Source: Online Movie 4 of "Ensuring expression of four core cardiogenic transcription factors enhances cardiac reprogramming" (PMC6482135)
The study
The authors use retroviruses to force expression of cardiac transcription factors in cultured mouse embryonic fibroblasts, and ask which combinations turn individual cells into cardiomyocyte-like cells. The factors are Gata4, Mef2c and Tbx5 (GMT), or these plus Hand2 (GHMT).

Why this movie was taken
It is part of a functional test of the transduced cells. This is a GHMT culture; Movies 1 and 2 are GMT and Movie 3 is also GHMT. The fibroblasts come from αMHC-Cre: Rosa26-GCaMP3 mice, so a cell makes the calcium sensor GCaMP3 (green, brighter when calcium rises) only after its cardiac αMHC promoter has been active. The medium contains TGF-β inhibitors. Filmed two to three weeks after transduction; no stimulus is mentioned. Single green panel, 30 frames, 672 by 512 pixels. The paper's calcium counts used 20X fields on an epifluorescence microscope; the magnification of this movie is not stated. Frame interval and scale are not given.

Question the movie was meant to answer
Does the calcium signal in the reporter-expressing cells change over time without stimulation, and if so, in which cells and with what pattern?

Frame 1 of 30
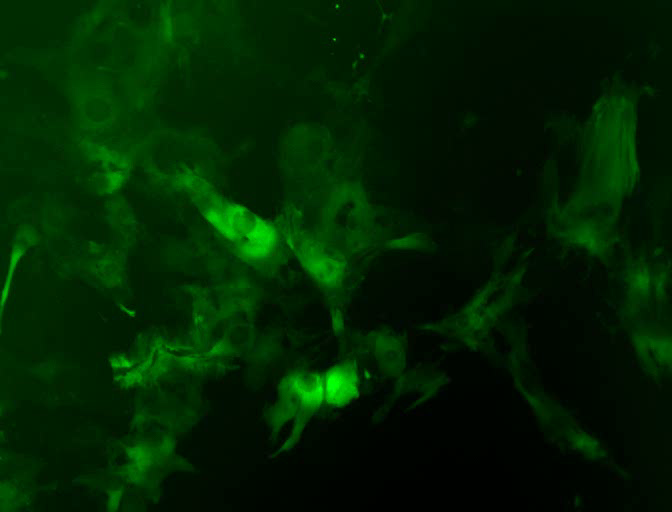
These are mouse embryonic fibroblasts pushed toward a cardiac fate by Gata4, Hand2, Mef2c and Tbx5, and every cell that makes GCaMP3 has had its αMHC promoter active at some point. Because Cre recombination is permanent, the sensor records that history; it does not prove the cell is a working cardiomyocyte now. In mature cardiomyocytes, depolarisation opens L-type calcium channels, the entering calcium triggers ryanodine receptors to release more from the sarcoplasmic reticulum, and SERCA and the sodium-calcium exchanger then clear it. The movie asks whether reprogrammed cells have assembled enough of this machinery to cycle calcium unprompted, and whether they do so alone or together.

At this moment the labelled cells are very uneven. A stout elongated cell and a tightly apposed pair below it are brightest, while broad neighbours are faint. Dim nuclei within bright cytoplasm fit GCaMP3's usual nuclear exclusion. Shapes range from spindles to spread cells, one with lengthwise fibres that could be stress fibres or immature myofibrils; I see no clear sarcomeric striations. One frame cannot separate high calcium from abundant sensor or a thicker cell, so the bright cells may be resting or mid-transient. Only change over time will tell.

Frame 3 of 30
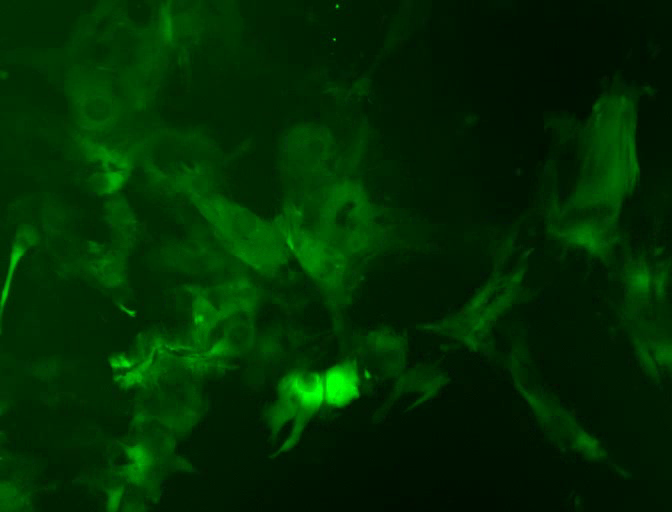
The stout elongated cell is clearing calcium from its cytoplasm, so it was in a transient when the movie began. Its GCaMP3 signal falls by frame 2 and nears that of its faint neighbours by frame 3, while its outline stays in place. The tapered cell touching it falls too, along with its downward process and a slender tip beside it that may be another arm; these are nearly dim by frame 2, ahead of the stout cell. Overlapping declines could mean gap-junction coupling or coincidence; we missed the rise, so cannot say which fired first.

Other cells run the opposite way: a nucleated cell below the dark crease and the branched cell farther off brighten at frame 2 and dim again at 3, so more than one group is active. The apposed pair stays bright, arguing against bleaching or a lamp change; it probably reflects abundant sensor, rounded thickness or sustained calcium. Removal by SERCA and the sodium-calcium exchanger would explain the falls, but fibroblasts can also release calcium through IP3 receptors. Repetition would be more telling.

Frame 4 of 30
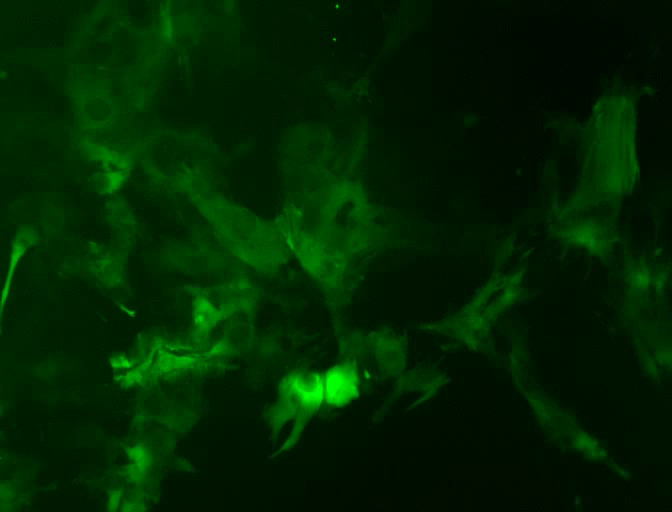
The stout cell has returned to rest: most of its calcium left in the first two intervals, and its slight further dip in GCaMP3 signal matches a dimming of the whole field, so no slow tail of clearance is shown. Its outline holds. The tapered neighbour is at its floor too, and neither cell has started a second rise.

Meanwhile, the ragged cell along the dark crease, to the lower left of the stout cell, brightens strongly in the cytoplasm just below that crease, nearly doubling over frame 3. It was also brighter at frame 2 than at 3, so this may be its second rise already, out of step with the stout cell, which argues against one wave sweeping the culture. One arm of the small angular cell above the crease brightens with it. The apposed pair remains steadily bright, and the fibrous cell on the far side shows no clear transient.

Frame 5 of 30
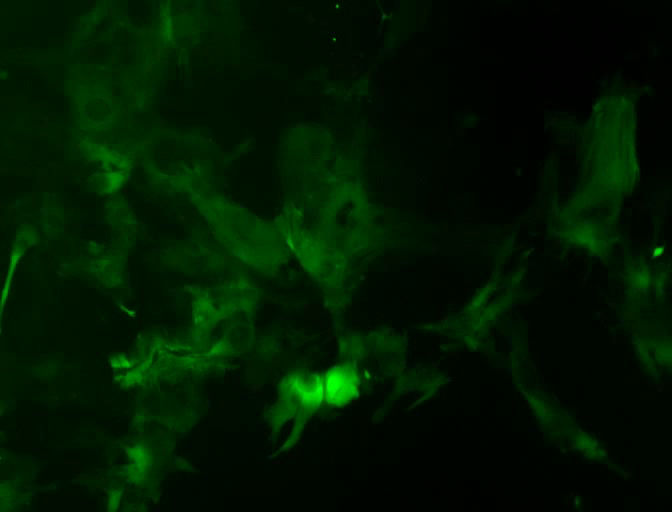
The ragged cell along the crease has already lost its extra calcium: the cytoplasm below the crease, brighter one frame ago, is dim again while the cell's outline stays put. Frame 4 therefore probably caught a brief transient near its peak rather than the start of a longer rise. Its return within one interval is faster than the stout cell's two-interval recovery, as if less calcium was released or clearance is stronger, though sparse sampling could hide the true peak.

The lit arm of the angular cell just above the crease dims over the same interval, so the two may share a signal through gap junctions, or simply coincide. Both fall after the stout cell had recovered, supporting local, out-of-phase activity over a culture-wide beat.

The stout cell dips only slightly, as does much of the field, so I would not read that as calcium. A compact spot beside the far-side cells flashes; a faint speck already lay there, so a small fixed process is likelier than drifting material. The apposed pair stays bright.

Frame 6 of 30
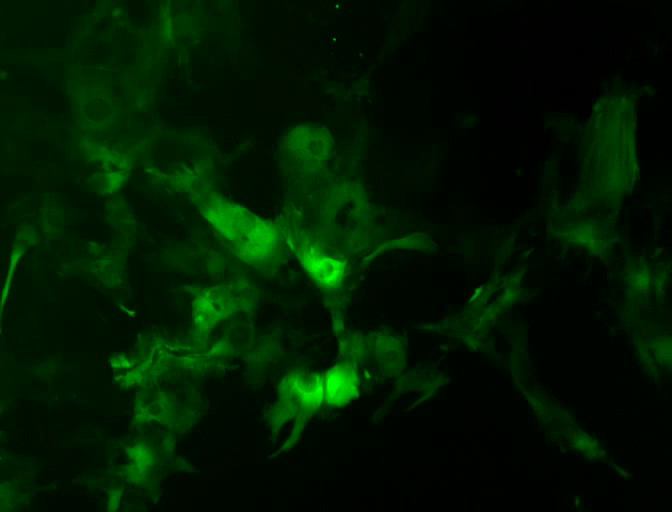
The stout cell has fired again: its GCaMP3 signal rises sharply within one interval after resting through frames 3 to 5, so this is a repeated, unprompted transient with a fast upstroke. That fits calcium-induced release, though IP3-driven release is not excluded.

The tapered neighbour rises with it, most strongly around its sensor-poor nucleus, and so do its downward process, the slender arm beside it, the rounded cell above and the small angular cell above the crease, this time including its nucleated body. The nucleated cell below the crease rises too, for the second time since frame 2, and the cytoplasm beside the apposed pair more weakly. My earlier preference for local, out-of-phase activity now looks too strong: a central group can fire nearly together. Gap-junction coupling is a plausible link, but the start and direction of spread fall between frames.

The far-side fibrous cell and the apposed pair barely change, which argues against a lamp fluctuation and shows that not every αMHC-history cell joins in.

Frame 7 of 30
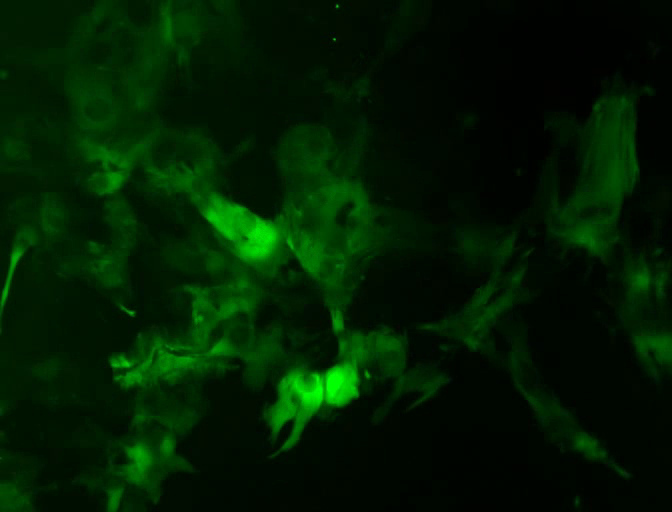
The central group, which rose together, is now separating by how fast each cell clears calcium. The stout cell holds its high GCaMP3 signal and edges higher, so its transient is still near peak. The tapered neighbour has lost nearly all of its bright perinuclear signal, the slender arm beside it has faded almost to background, and the rounded cell above and the small angular cell above the crease have dimmed too. Sharing a start does not impose a shared duration: SERCA and exchanger levels, calcium load and sensor buffering probably differ between unevenly reprogrammed cells.

The downward process brightens further while the tapered body empties, so it may belong to another cell, contrary to my earlier assignment. A flat flank on the outer side of the apposed pair lights up for the first time, though the two rounded bodies stay steady; the flank may be a separate cell beneath them.

The ragged cell brightens below the crease as the angular cell falls, its third rise after frames 2 and 4, so it probably runs its own, faster rhythm. The far-side fibrous cell remains essentially steady.

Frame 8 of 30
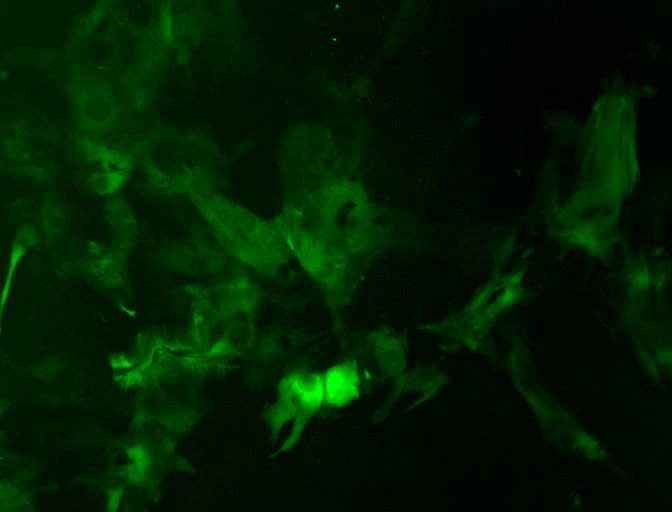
The stout cell has now cleared most of its calcium: it held high GCaMP3 signal through frames 6 and 7, then fell to near-neighbour brightness in a single interval. A sustained top followed by a steep fall fits release or entry ending and clearance taking over, although two beats in quick succession would look the same at this sampling. The faint cytoplasm beyond the former bright end was there, equally dim, before and during the transient; it only becomes easier to see as the stout cell dims, so it probably belongs to a faint overlapping cell and is not relaxation after shortening.

The downward process empties together with its foot beside the apposed pair, a frame after the tapered body, supporting a separate cell. The flank of the pair fades, and the ragged cell below the crease dims, so its rise was brief again.

Farther away, the branched cell brightens along its upper arm while a cell near the far-side fibrous cell dims, suggesting separate timing there. The two bodies of the apposed pair remain steady.

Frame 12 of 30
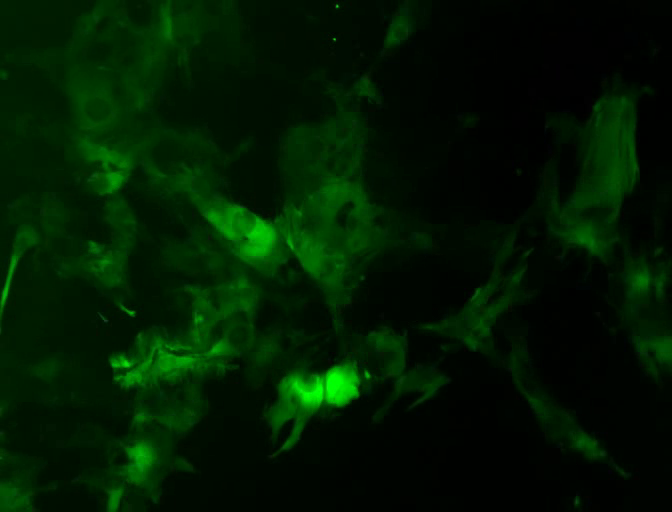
The stout cell fires two more transients, in frames 9 and 12, so it is cycling calcium repeatedly without stimulation. Its cytoplasm brightens within one interval, has lost about two thirds of the rise by frame 10 and is dim in 11, a shorter transient than the one spanning frames 6 and 7. Rises at frames 6, 9 and 12 hint at a rhythm, though sparse sampling could miss beats.

Its neighbours follow only sometimes. The lower tapered cell and the downward process rise with it in frame 9; the process and its foot fire again in frame 11 while the stout cell rests, then empty as it fires. Weak or intermittent gap-junction coupling between independent oscillators would fit, as would chance overlap.

A signal may also pass between cells above: cytoplasm beside the rounded cell and a thin arc farther up brighten at 11, and the smaller cell and spindle beyond them light up only at 12. Two frames cannot separate relay from coincidence. The apposed pair stays steady.

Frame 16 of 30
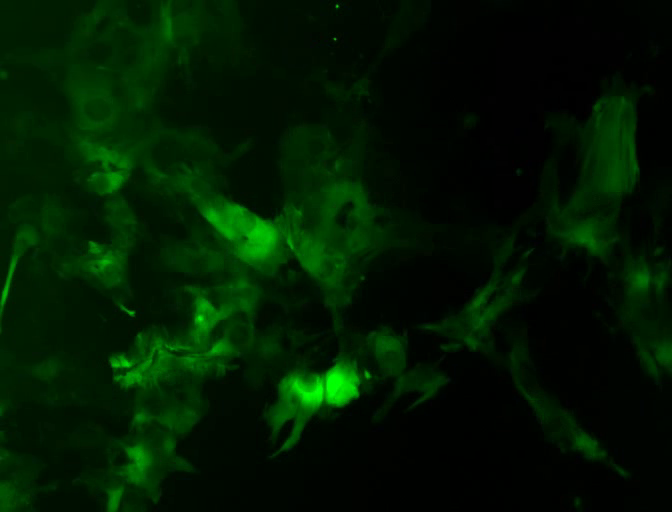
The stout cell now looks like a fairly regular pacemaker: it empties by frame 13, rests through 14, and fires again in 15, extending the upstrokes at 6, 9, 12 and 15. Its GCaMP3 signal stays high into frame 16, as in frames 6 and 7, whereas the transient at 12 cleared within one interval and the one at 9 mostly did. Transient duration may vary with store load, or sparse sampling may catch different phases.

Other cells keep different time. The downward process flashes in frame 13 and weakly in 15, extending an every-other-frame pattern from 9 and 11. The long spindle also flashes at 13 and 15, more strongly, and the body of the branched cell beside it joins at 13. Alternation this close to the sampling limit could hide faster rates. The angular cell lights its nucleated body at 14 and its lower arm at 16, so it may be two overlapping cells. This favours several local oscillators, probably loosely coupled at most. The far-upper spindle stays quiet, and the apposed pair remains steady. No clear shortening accompanies these transients, so contraction remains unshown.

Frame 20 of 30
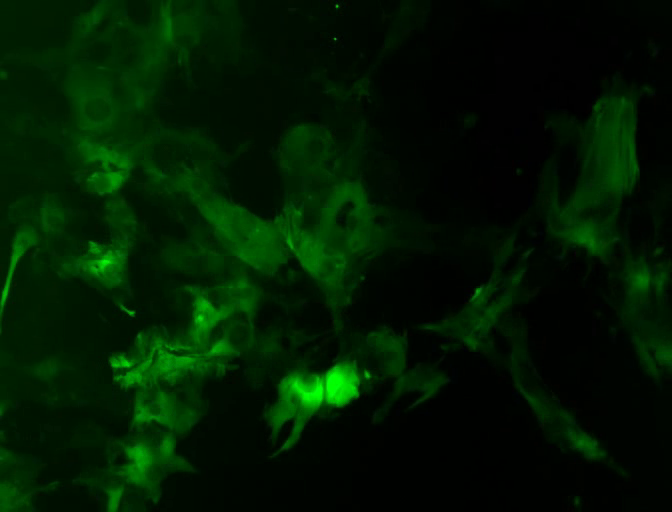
The stout cell keeps its beat: it empties by frame 17, fires in 18, and is dim again in 19 and 20. Upstrokes at 6, 9, 12, 15 and 18 make a repeating internal cycle of calcium release and store refilling, or a pacemaking membrane, more likely than chance release, although sampling this sparse could disguise a faster rate.

Its neighbours hold no fixed phase to it. The tapered cell brightens around its nucleus in frame 17, before the stout cell; the process below is weaker then and strongest in 18, so calcium may spread down from the body or be relayed to a separate cell. The rounded cell and the angular cell above the crease now peak after the stout cell, in 19. Such shifting order fits separate oscillators with weak or intermittent coupling. The long spindle flashes again in 17 but skips 19.

A different change is under way in the star-shaped cell above the ragged one: its perinuclear signal, dim through the first ten frames, climbs steadily from frame to frame without falling back. Calcium is probably accumulating there rather than cycling. The apposed bodies remain steady.

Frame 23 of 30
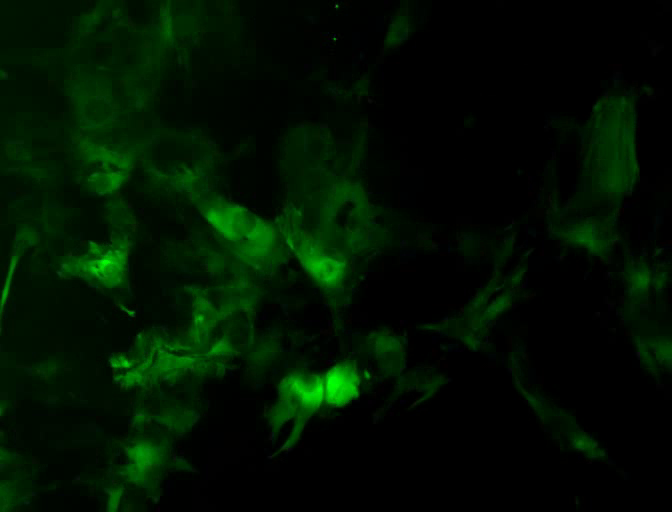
The stout cell breaks its beat: after upstrokes every third frame through 18, it stays dim at 21 and 22 and fires only at 23, its GCaMP3 signal rising around the sensor-poor nucleus but less than in earlier beats. My "fairly regular pacemaker" reading was too strong. A skipped or delayed beat would fit a slowly refilling store or an unstable membrane oscillator, though a brief transient between frames could have been missed.

The tapered cell fires first, at 22, and is still bright at 23. The downward process and its foot rise with it but empty by 23, again favouring a separate, faster-clearing cell. The faint cytoplasm beyond the stout cell's upper end, with its own nucleus, also brightens at 22. Either neighbour could have helped trigger the stout cell, but order alone does not prove coupling.

The branched cell's body flashes at 21 with a weak rise in the long spindle, as both did at 13, hinting at a second local group. The far-upper spindle fires at 23. The star-shaped cell keeps climbing through all three frames, so its rise is sustained. The apposed pair remains steady.

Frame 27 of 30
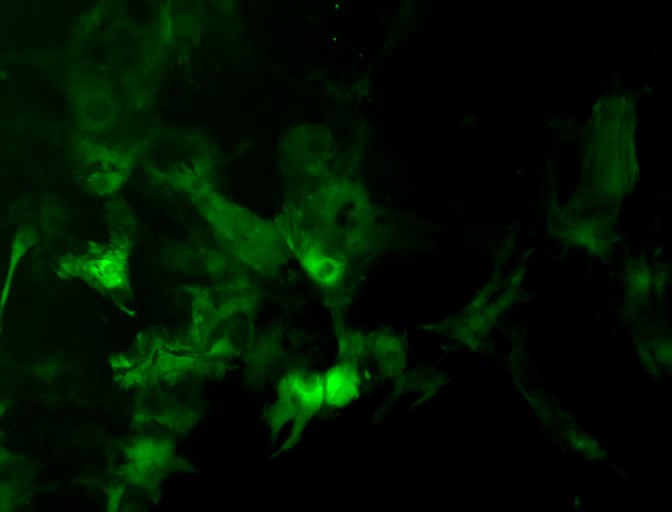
The tapered cell leads another near-synchronous event in the central group. By frame 24 the stout and tapered cells have cleared their calcium, and both stay quiet through 26. At 27 the tapered cell's GCaMP3 signal jumps around its nucleus, together with the downward process and its foot, while the faint cell overlapping the stout cell brightens along its length. The same set rose at 22, so coupling is plausible, though a shared rhythm by chance remains possible. The stout cell's perinuclear transient has not returned; a brief beat could fall between frames.

The rounded cell above fires at 24 and fades by 26, one frame after the stout cell, as at 19. The slender arm flashes with it while the tapered cell is dark, so that arm is probably another cell. The long spindle flashes at 24 and 26; the branched cell's upper arm is bright at 24 and stays so at 25, when the spindle is dim.

Two cells have stopped cycling high: the star-shaped cell rises to about five times its early level above background, then slows, and the ragged cytoplasm below the crease holds near its earlier peaks. The apposed bodies remain steady.

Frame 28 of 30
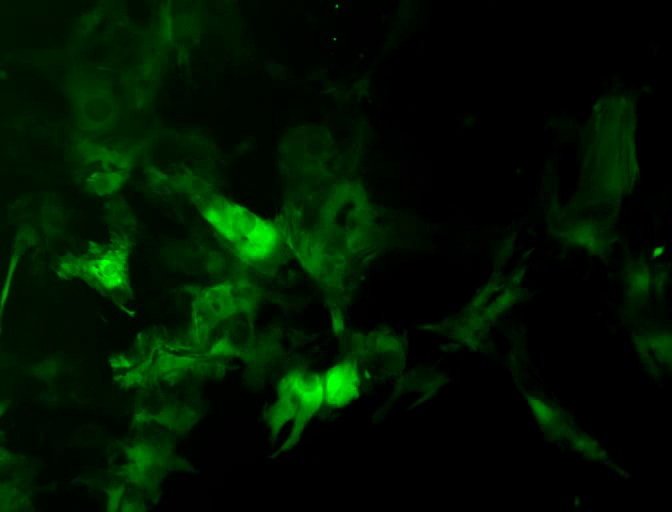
The stout cell fires again one frame after the tapered cell, so its rhythm has slowed rather than stopped. Its GCaMP3 signal jumps around the sensor-poor nucleus while the tapered cell, bright at 27, empties. The tapered cell also led by one frame at 17 and 22, making three cycles in the same order about five frames apart. That regularity weakens my frame 20 view that the neighbours hold no fixed phase. Delayed gap-junction triggering is plausible, though two oscillators of similar period, or undersampling of faster beats, could look the same.

The nucleated body of the angular cell above the crease brightens with the stout cell. The downward process nearly doubles its signal in a short upper segment while its foot dims, so calcium is still rising there after the tapered body has emptied, as at 18. The flat flank beside the apposed pair lights up too, as at 7 and 18, which ties it to this group. Farther off, the long spindle flashes again, extending 24 and 26, and the compact spot by the far-side cells flashes for the third time, after 5 and 21. The star-shaped cell stays high, and the apposed bodies remain steady.

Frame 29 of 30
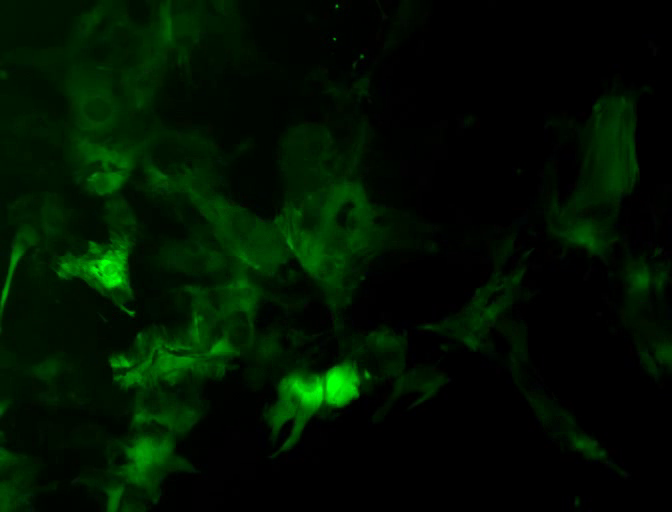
The stout cell has cleared its latest transient within one interval: the GCaMP3 signal around its nucleus drops to the level of its faint neighbours, while its outline stays put, so no shortening is evident. Its beats at 18 and 23 also cleared by the next frame. Because the last two followed longer rests, which should have allowed fuller stores, this weakens my frame 16 idea that store load sets transient duration; different sampling phases could explain the variation instead.

The angular cell above the crease falls with it, the flank beside the apposed pair fades, and the upper segment of the downward process is now empty. The rounded cell stays dim, so its one-frame lag behind the stout cell at 19 and 24 is not a fixed rule. The tapered cell stays quiet, so most of the central group is between beats.

Elsewhere activity continues on other clocks: the lowest bright cell beneath the ragged one flares, as it did at 27, while the long spindle dims along most of its length. The compact far-side spot fades to the faint speck that was always there. The star-shaped cell remains high and the apposed bodies steady, showing again that these falls are cell-specific.

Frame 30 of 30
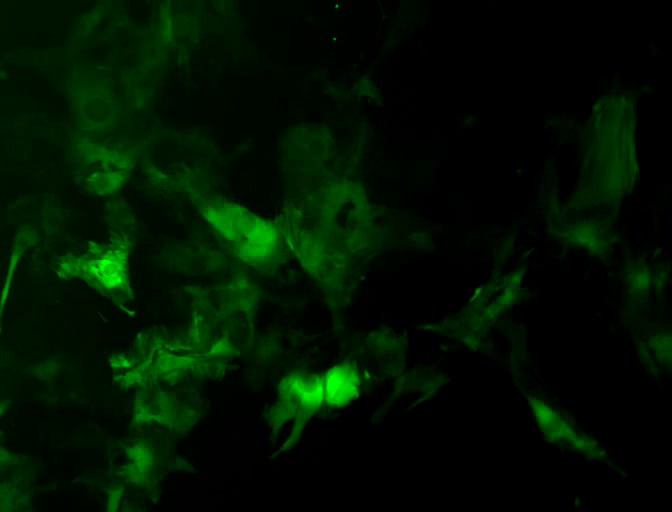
The stout cell ends the movie by firing without its usual leader: its GCaMP3 signal jumps along the whole body, only two frames after its beat at 28, while the tapered cell, downward process and angular cell stay dim. The tapered cell therefore need not trigger it, and my frame 28 suggestion of delayed gap-junction triggering now looks weaker. The stout cell probably has its own unstable oscillator, which neighbours may sometimes entrain; a tapered-cell beat between frames remains possible.

The long spindle flashes again, keeping its alternation from 24, with a slight rise in the branched cell beside it. The small far-upper cell brightens weakly. Below the ragged cell, the lowest bright cell loses its signal while the nucleated cell just above it gains, so these two touching cells are out of step. The star-shaped cell is still high, and the apposed pair stays steady.

Overall, some αMHC-history cells cycle calcium repeatedly without stimulation, each largely on its own timing, one shows a slow sustained rise, and others stay quiet. Coordinated beating, contraction and a ryanodine-receptor mechanism remain unproven.

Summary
Gata4, Hand2, Mef2c and Tbx5 push fibroblasts toward a cardiac fate. Cells with past αMHC activity make GCaMP3, which reports their cytoplasmic calcium. Many cycle calcium here. The stout cell is already in a transient at frame 1, clears it by 3, then rises at 6, 9, 12, 15, 18, 23, 28 and 30, so a roughly three-frame rhythm becomes irregular. The tapered neighbour rises with it at 6 and 9, one frame earlier at 17, 22 and 27, but not at 12, 15 or 30. The rounded cell fires at 6, 19 and 24. The long spindle flashes every other frame at 13-17 and 24-30, and the far-upper spindle fires at 12 and 23. The ragged cytoplasm below the crease flickers early (peaks at 2, 4, 7, 12, 15, 17), then holds near its peak level. The star-shaped cell climbs steadily from about frame 12, to some five times its early level above background. The apposed bodies stay bright, but a flat flank beside them fires with the central group at 7, 18 and 28. The transients probably reflect store release and pumping, with weak, intermittent coupling possible.

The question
Yes: calcium changes over time with no stimulus mentioned, and the movie shows this clearly. The stout cell gives the best evidence, repeating while the apposed bodies and far-side fibrous cell barely change. The tapered cell, downward process, long spindle and several neighbours also cycle. The pattern is answered only partly: cells mostly keep their own timing, with near-synchronous events in the central group at 6 and, without the stout cell's transient, at 27, and two cells remain raised. With no frame interval and sparse sampling, true rates and firing order are uncertain. The movie does not show contraction, a ryanodine-receptor mechanism or benefit from Hand2.

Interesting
1. The stout cell's rhythm slips after frame 18. Every tapered-cell event from frame 6 on coincides with, or comes one frame before, a stout-cell beat, yet the stout cell also fires alone at 12, 15 and 30. An unstable oscillator that neighbours sometimes entrain could explain this, but with five tapered events chance alignment is not excluded. Confidence is high for the irregularity, low for coupling. In related reprogrammed cultures given a TGF-β inhibitor, connexin-43 lies at the cells' edges and the L-type blocker nifedipine slows spontaneous transients (PMC4579788). Fast imaging with a gap-junction blocker, nifedipine, or ablation of the tapered cell would test both ideas here.

2. The star-shaped cell's signal rises without falling back, slowing after frame 26. It could be a sustained calcium rise, from entry, failing clearance or injury, or, if frames are far apart, accumulating sensor. I am confident of the ramp, not of its cause. Longer recording with a calcium-insensitive reference label and a viability dye would help.

3. The apposed bodies have strong sensor signal but no visible cycling, so αMHC history may not predict calcium function; calcium overload or recent division are alternatives, and one body is partly clipped at the display ceiling, so small changes there could be hidden. Confidence in the cause is low. Caffeine pulses and staining for α-actinin and calcium-handling proteins would separate these.

